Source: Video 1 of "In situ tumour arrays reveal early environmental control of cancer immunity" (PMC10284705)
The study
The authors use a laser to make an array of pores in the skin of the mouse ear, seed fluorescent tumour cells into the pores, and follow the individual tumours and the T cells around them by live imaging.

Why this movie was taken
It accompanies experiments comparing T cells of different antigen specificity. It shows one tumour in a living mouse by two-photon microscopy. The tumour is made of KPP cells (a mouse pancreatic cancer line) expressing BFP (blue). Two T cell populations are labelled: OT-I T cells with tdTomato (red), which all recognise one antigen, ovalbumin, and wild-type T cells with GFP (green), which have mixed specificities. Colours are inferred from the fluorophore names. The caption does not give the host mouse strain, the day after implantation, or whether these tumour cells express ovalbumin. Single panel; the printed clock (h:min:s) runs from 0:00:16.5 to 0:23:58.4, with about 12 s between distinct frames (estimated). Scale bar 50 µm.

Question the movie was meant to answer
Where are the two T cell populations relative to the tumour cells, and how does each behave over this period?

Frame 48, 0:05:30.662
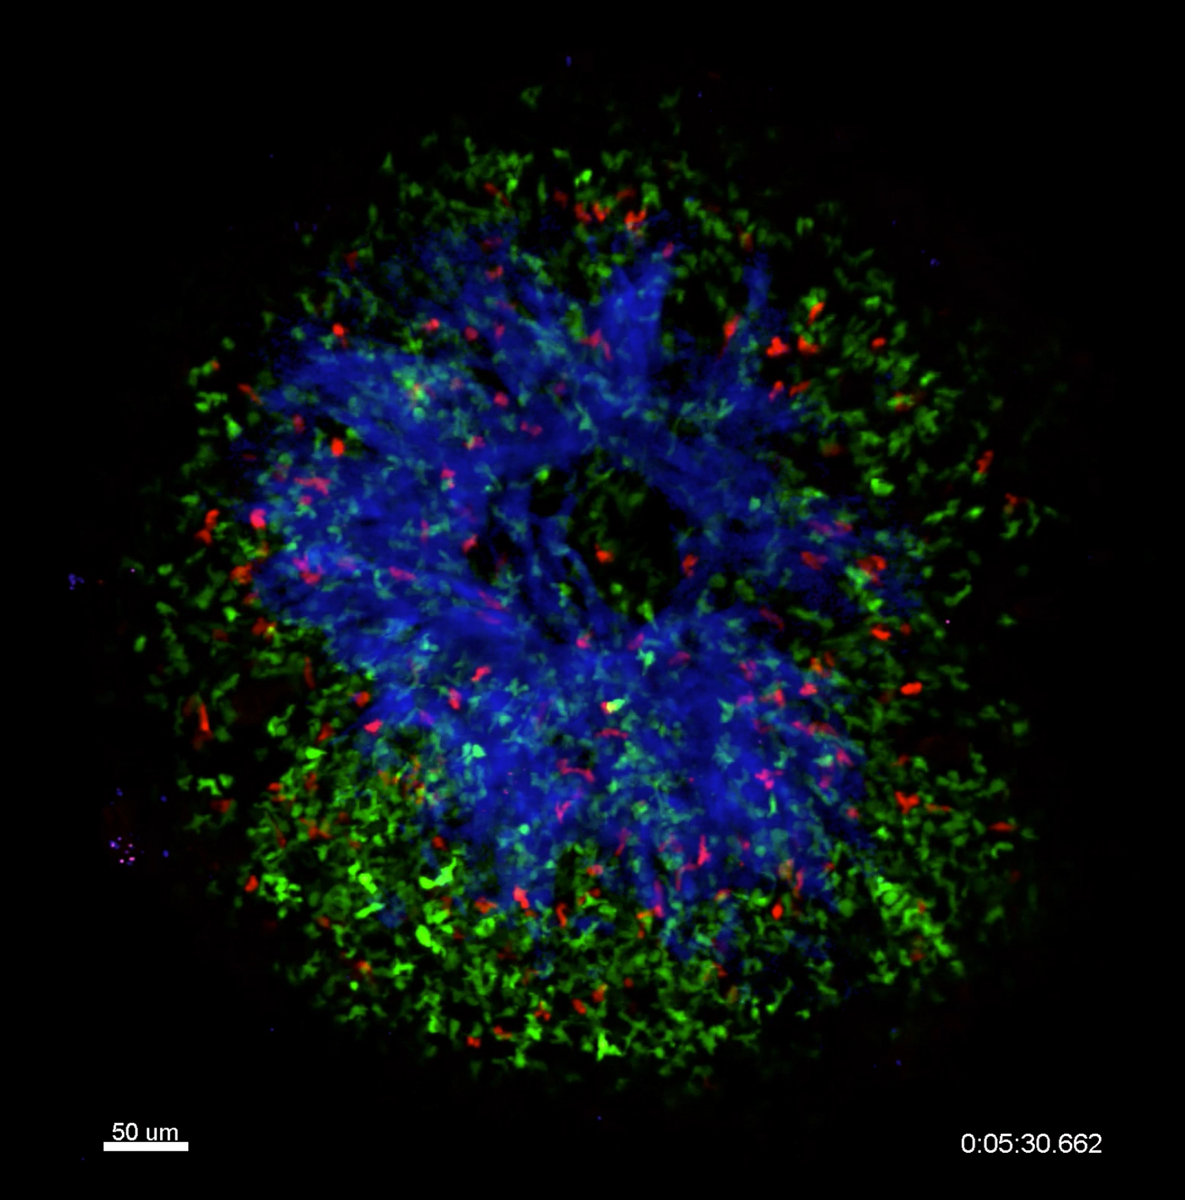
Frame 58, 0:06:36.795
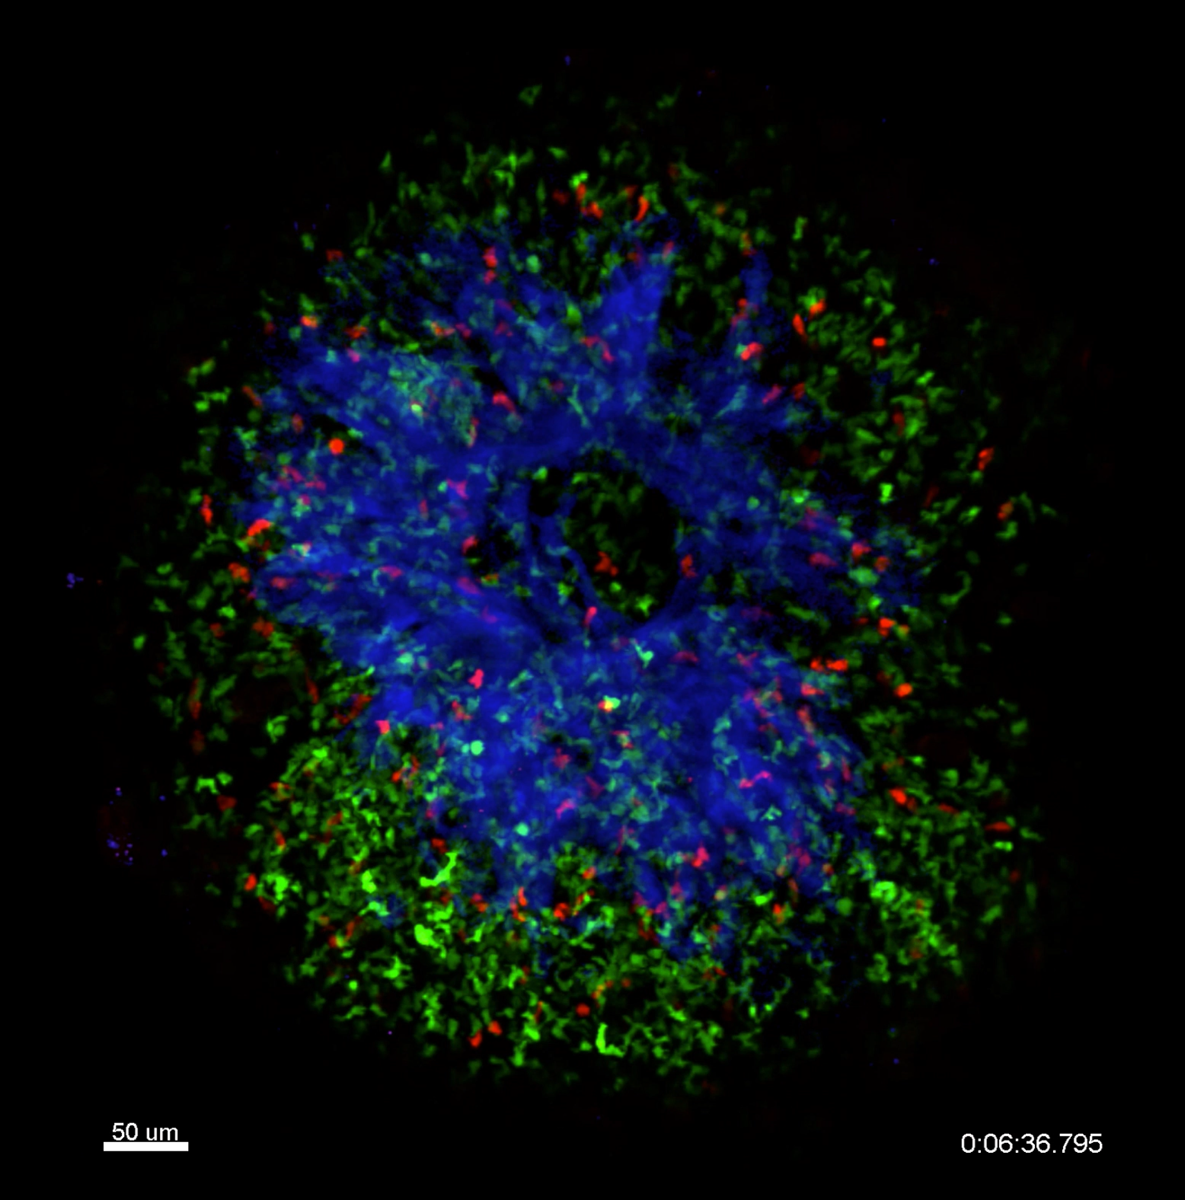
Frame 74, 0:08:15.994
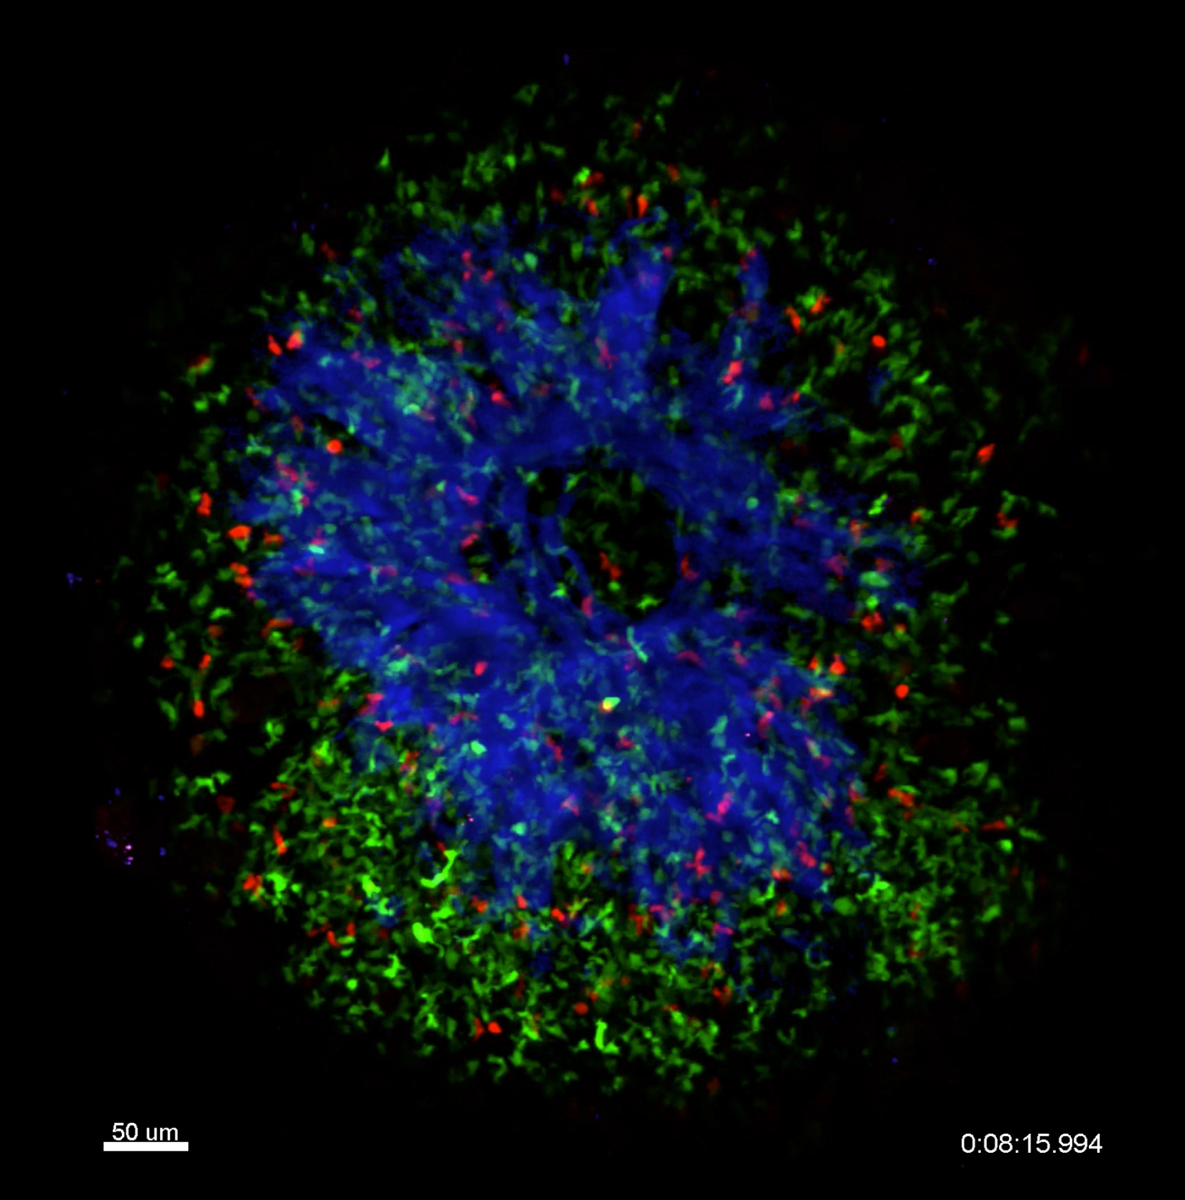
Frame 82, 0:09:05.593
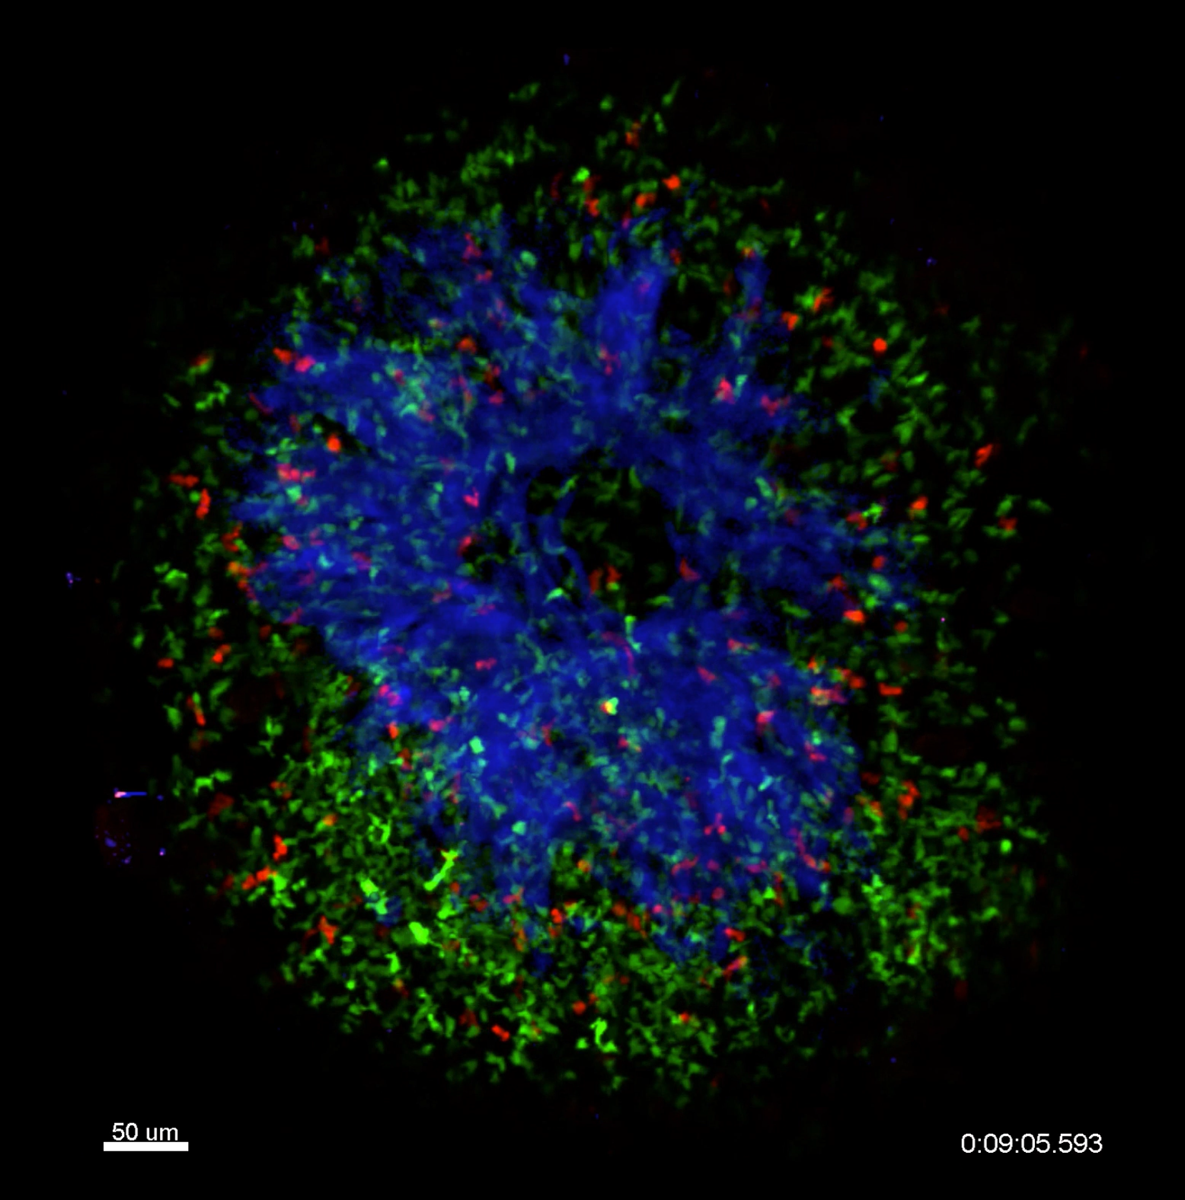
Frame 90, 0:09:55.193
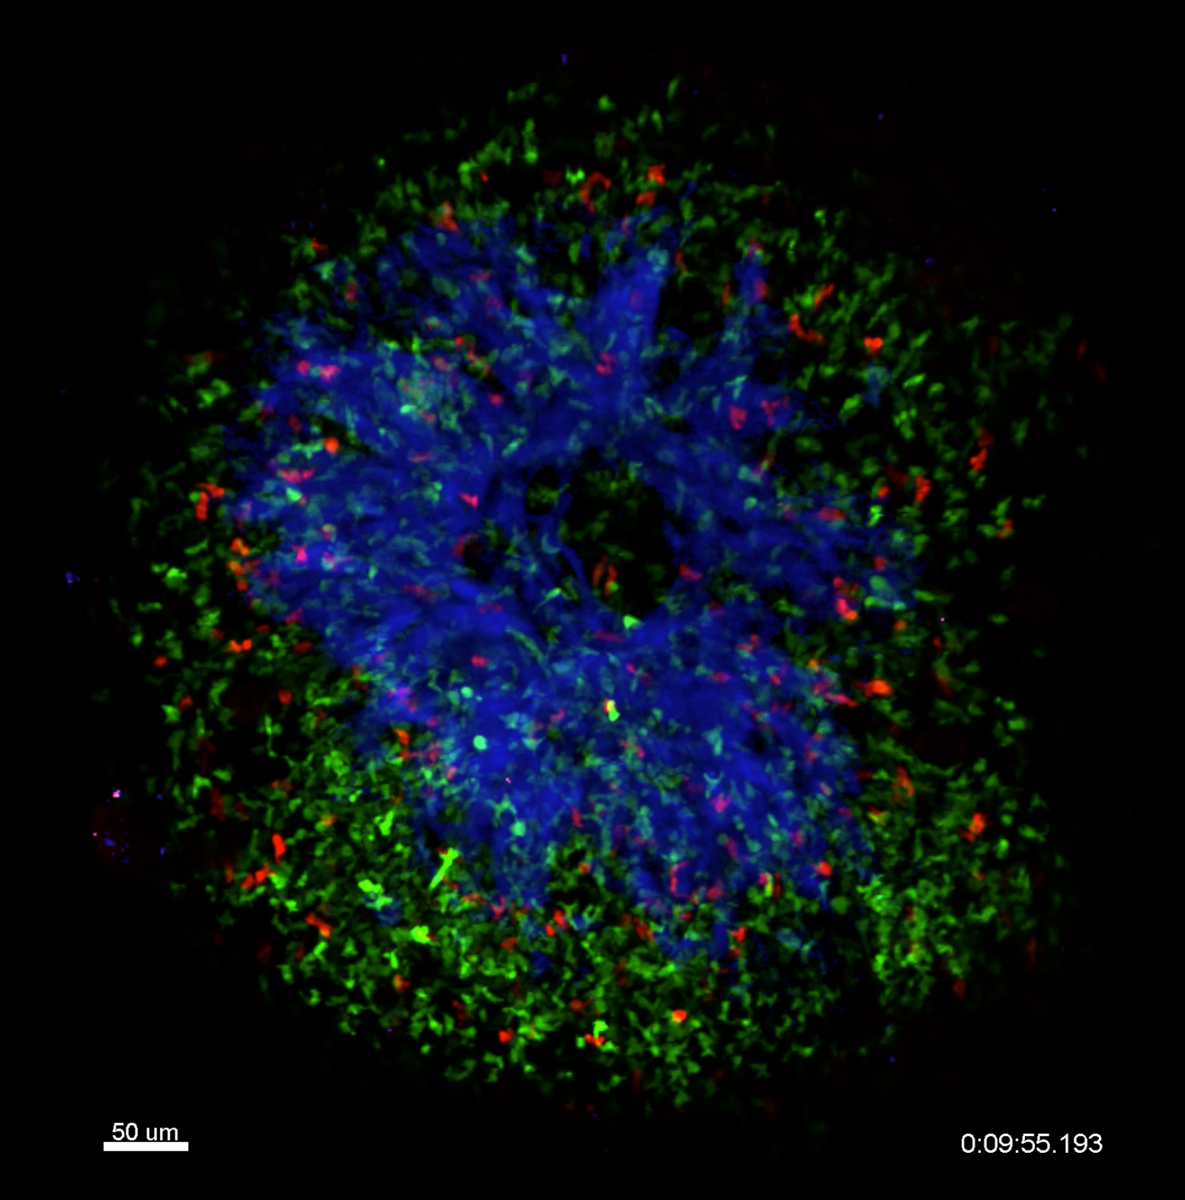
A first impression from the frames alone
Wild-type cells pause for about ten minutes inside the tumour while OT-I cells around them turn over. Seen: a bright, compact wild-type cell sits within roughly 5 µm of one site from about 4:57 to 15:59. It changes from round to angular but does not travel. A second compact wild-type cell lower in the lobe is nearly as persistent up to about 9:55, then reappears about 10-15 µm away. Established: in other tumours, antigen recognition can slow or stop T cells. Inference: a few clones in the mixed wild-type pool may recognise tumour or host antigen here, whereas an OT-I cell could not if the tumour lacks ovalbumin. Confinement, adhesion, inactivity or a non-T GFP-positive cell could look the same. The notes did not follow these cells.

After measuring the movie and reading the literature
Both T cell kinds pause inside the tumour
One bright wild-type T cell does stay put in the tumour for about ten minutes, but stays that long are as rare and as frequent among OT-I cells in the same tumour, so this pause is not evidence that wild-type cells recognise it.

Three decisive tests cannot be run on these files: depth tracking, a signalling reporter in the T cells, and the same mixture in a tumour with ovalbumin. What follows concerns one tumour, and why any cell stops is untested.

The pause itself is seen. The movie holds 23 distinct images about 66 s apart on the printed clock, each repeated about ten times. After removing roughly 10 µm of tissue drift, the bright green cell stays within about 4 µm in 11 of 11 successive images, from about 5 to 16 min, while turning from round to angular. Earlier images show other green shapes at the site. The second cell is round and nearly motionless for the first 12 images; it then fades in place while another cell arrives about 10 µm away. The reported reappearance is probably a different cell.

The proposed contrast with OT-I cells is not borne out at the length claimed. An OT-I cell about 80 µm away holds its place for about 15 min. Taking the same number of brightest cells of each colour per image over the tumour, stays of at least ten images number 5 of 740 green chains and 7 of 816 red ones. With intensity thresholds they are 5 of 482 and 9 of 906. Chains are runs of detections, so these are not cell counts.

One measurement goes the other way. Stays of at least six images are more common in green at every setting: 25 of 482 against 11 of 497 at the strictest red threshold (P=0.017) and 32 of 906 at the loosest (P=0.16). With equal numbers per image the excess remains in direction, P=0.06-0.23, and the bootstrap intervals include zero. Outside the tumour cells the green excess is larger, for example 67 of 790 against 37 of 1,012 (P<0.001). That does not fit recognition of tumour cells in particular; recognition of host antigen, or static GFP cells that are not T cells, could both fit and are not excluded.

Both other movies opened contain long-staying T cells, but have a single population and cannot test the contrast. The passages and figures of the source paper that I examined compare rejection and infiltration by wild-type and OT-I cells, with no analysis of pauses; the reporting summary could not be read. The nearest paper opened describes stationary rounded T cells inside an antigen-bearing melanoma.

Verdict: a real pause, probably ordinary behaviour shared by both populations; selectivity for wild-type cells is not shown.

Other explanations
1. Some wild-type clones recognise tumour or host antigen and arrest (about 10-15% as the cause for cell 1). For: the modest green excess at six images; the paper shows polyclonal but not OT-I T cells reject KPP tumours and has dominant clonotypes. Against: no excess at ten images over BFP, larger excess away from tumour cells. Host antigen outside the tumour cells is not excluded.
2. Non-motile, dying or non-T GFP+ cells (about 25% for cell 2, about 10% for cell 1). For: cell 2 is small, round and unchanging; very bright static green cells lie outside the lobe and could also produce the green excess there. Against: cell 1 changes shape. No marker decides.
3. Successive different cells. Probable for cell 2 after t=11 and for the cell 1 site before t=5; unlikely at t=5-15, but 66 s gaps leave it possible.
4. Repeated frames. About ten copies of each image exaggerate stillness, but 11 independent images remain.
5. A cell above or below tumour cells. The display appears to be a flattened stack; not excluded.

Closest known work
PMC7387409 (opened at passages), nearest: GFP OT-I cells in ovalbumin melanoma; some stationary, rounded, confined cells in the tumour core, faster cells at the margin. Same: compact stationary intratumoral T cells. Differs: antigen-bearing tumour, one T cell population. Left as new: only that both co-transferred populations show such pauses in one apparently ovalbumin-free tumour, a minor case.
PMC9913970 (opened at passages): pausing phases and arrest coefficient of ovalbumin-directed killer cells in pancreatic tumours. Differs: no polyclonal co-transfer.
PMC6423744 (opened, a check, short passage only): relates T cell motility in tumours to oxygen.
PMC2118741 and PMC2268880: tried, not available; not read.

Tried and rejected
My first draft called the green-red difference not significant; after bleed correction it is nominally significant at two red thresholds, so that statement is withdrawn. Red fading as the explanation: not sufficient, since the direction persists with equal numbers per image. Red signal at cell 1 as an OT-I partner: bleed-through. First affine script failed, rewritten. Linking dim green cells: not attempted, too dense at 66 s. Rate comparison with Videos 6 and 7: rejected, different density and time base. Yellow spot near (617, 707), t=2-9: overlapping red and green cells, which later separate.

